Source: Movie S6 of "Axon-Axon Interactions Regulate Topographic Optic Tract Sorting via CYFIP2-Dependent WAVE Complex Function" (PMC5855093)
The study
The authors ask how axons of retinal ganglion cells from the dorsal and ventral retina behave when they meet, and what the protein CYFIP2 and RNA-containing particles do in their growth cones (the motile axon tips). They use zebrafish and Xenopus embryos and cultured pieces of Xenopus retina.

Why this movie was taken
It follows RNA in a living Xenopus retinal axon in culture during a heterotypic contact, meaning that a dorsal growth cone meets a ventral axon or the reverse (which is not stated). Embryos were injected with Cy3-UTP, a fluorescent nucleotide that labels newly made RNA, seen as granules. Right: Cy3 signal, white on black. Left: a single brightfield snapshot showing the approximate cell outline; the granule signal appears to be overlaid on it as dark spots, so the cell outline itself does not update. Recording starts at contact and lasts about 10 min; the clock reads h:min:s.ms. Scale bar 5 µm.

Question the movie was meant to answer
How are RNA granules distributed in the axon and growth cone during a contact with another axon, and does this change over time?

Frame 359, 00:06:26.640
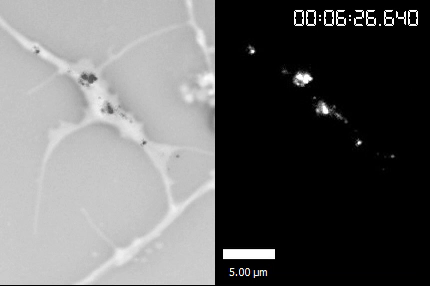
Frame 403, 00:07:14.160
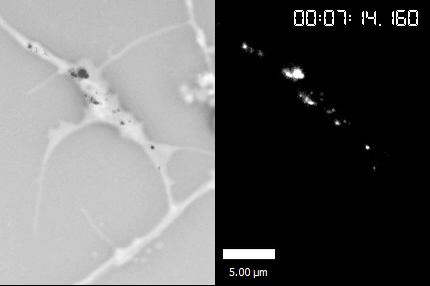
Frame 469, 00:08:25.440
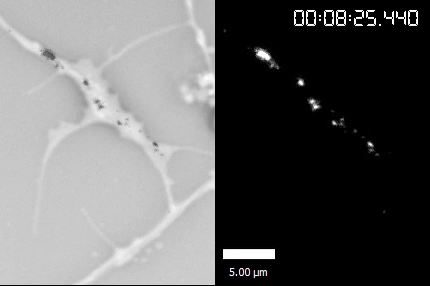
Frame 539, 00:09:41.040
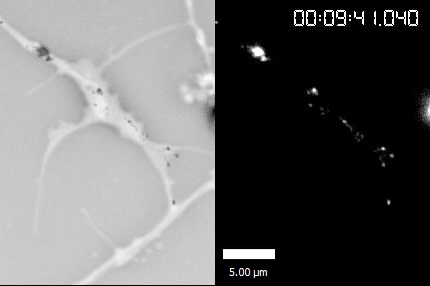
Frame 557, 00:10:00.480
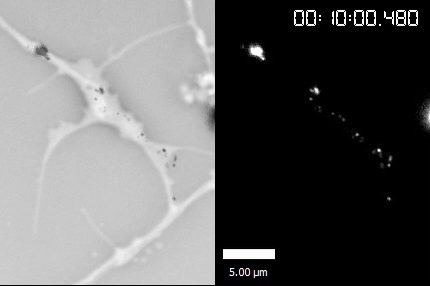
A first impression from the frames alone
Two separate RNA arrivals stop at nearly the same place at the contact. A faint trace arrives at about 8:18. After it is lost, a brighter granule arrives by about 9:28, and in the sampled frames the two stopping places lie within about 1 µm of each other. The second granule stays there for at least 10 s and then slips back only slightly. No RNA had reached this zone earlier. A repeated stop suggests a docking site or the end of a microtubule at the contact. Two events are few, and the process tip itself limits how far a granule can go.

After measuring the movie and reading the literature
Two RNA granules turn back near an axon contact
Late in a ten-minute recording of one axon, two RNA particles in turn ran out along the process touching another axon, halted within about 0.7 µm of each other and slowly slid back; repeated halts at least as close together also occur well short of the contact, so a docking site at the contact is not shown.

What would decide the question cannot be tested here: there is no free-tip control and no live membrane, microtubule or actin image, and no other movie I opened shows RNA at a contact.

The observation itself is real. In one axon, 2 of 2 granules that reached the contact end turned close together. A faint one turned at 8:22 and a much brighter one at 9:31, with furthest points 0.68 µm apart. No earlier spot came so far; the nearest fell 1.6-2.0 µm short. The first stayed about 27-29 s before flickering out; the second stayed at least 36 s, to the end of the recording.

A docking site made by the contact does not follow. Neither granule stays fixed: they creep back at about 0.03 and 0.024 µm/s and each covers 0.8-0.9 µm. Such creep follows the turn in 4 of 6 visits I could fit, including two that never reached the contact. Repeated stops also occur elsewhere: three faint visits, 2.5-3.0 µm short of the contact, turn within 0.07-0.42 µm of each other, though these may be one granule returning. In the axon-shaft movie, with no contact shown, a granule stays within 0.55 µm for 26 s. The drawn target axon lies just beyond the turning points, so the end of the process probably limits travel.

Several results go against my reading. Creep is absent or weak in 2 of 6 visits. The bright granule moves only 0.20 µm in its quietest 10.8 s, less than its apparent diameter of 0.33 µm, so for that window it meets the docking criterion used in a related paper; the faint one does not. Withdrawal of the whole process is not supported: two nearer spots move outward while the bright granule moves back, and the creep is slower than the paper's mean filopodial retraction of about 0.12 µm/s. Yet the bright granule runs up to about 0.9 µm outside the outline, which is a snapshot from T = 0, so the real tip position is unknown.

I infer ordinary peripheral excursions of RNA. In the same cell type mRNA follows microtubule ends into filopodia, the nearest known result. The source paper reports RNA moving into the periphery after contact, and Fig. 6E marks granules in processes facing the other axon; I found no stopping points or dwell times there. What is left as new is one pair of nearby turning points. A test would compare turning points at touching and free tips with membrane and microtubules imaged live.

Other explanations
1. RNA docking site set up by the contact (about 15%). For: 2 of 2 turn within 0.7 µm, no earlier arrival, granule 2 passes a 10-s docking criterion. Against: close coincidences away from the contact; granule 1 does not pass; both creep; n = 2, no free-tip control.
2. The whole process draws back, giving the creep (about 10%). For: granule 2 ran up to about 0.9 µm outside the outline, with overlay and right panel agreeing to about 1 px at frames 516 and 520, and the outline is a T = 0 snapshot, so the process moved or was imperfectly drawn. Against: in frames 538-557 two nearer spots moved outward (0.010 and 0.019 µm/s) while granule 2 moved back (0.022 µm/s), so no shared drift (those spots may be carried independently). The creep is slower than the paper's filopodial retraction, about 0.12 µm/s (Fig. S2G).
3. Same RNA seen twice or a noise speck (about 3%). Against: granule 2 is followed from the branch point and is about 5-fold brighter; granule 1 is tracked over about 40 frames with brief dropouts.
4. Clipped black level or focus (about 2% as the cause of the stops): could explain the loss of granule 1, not the shared turning place.

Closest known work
Nearest: PMC6139529 (Leung 2018, opened passages). Xenopus retinal growth cones; beta-actin mRNA makes microtubule-dependent excursions into filopodia behind EB1-tipped microtubules; granules in the central domain often become stationary. Same: cell type, excursions into thin processes. Differs: netrin cue, no axon contact; the passages read give no repeated stop at one site.
PMC5563073 (Wong 2017, opened passages): Cy-UTP RNA in retinal axons in vivo docks >10 s at sites of branch emergence and enters branches to their tips. Same: label type, pauses. Differs: branch sites in vivo. Granule 2 meets its docking measure for its quietest 10 s; granule 1 does not.
PMC5855093 (source, opened): recruitment to the periphery after contact; no single-granule stops.
PMC3281045 (opened passages): actin flows rearward in growth cones (Aplysia); no absolute rate taken.
PMC6751374 (search summary only): mitochondria occasionally in growth-cone filopodia.
Left as new: only that two granules turned near each other at one contact.

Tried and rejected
Noise or codec speck: rejected by the tracks. Overlay misregistration: dark spots match to about 1 px at frames 516 and 520; at 526 the search picked a point about 3 px away (matching is clean again at 540). The tip-zone maximum in a check used columns and rows that include the branch, so it was not used as a noise level. The left-process check used a box including the growth-cone body and was dropped. Phase-correlation drift was inconsistent and replaced by following two spots. The hold statistics in a check mixed in hub spots; the window in a check was too narrow and could bias means and SDs, so the open-ended turning points of a check are used instead. My first draft said granules fit the docking definition poorly; the window test corrected that for granule 2.

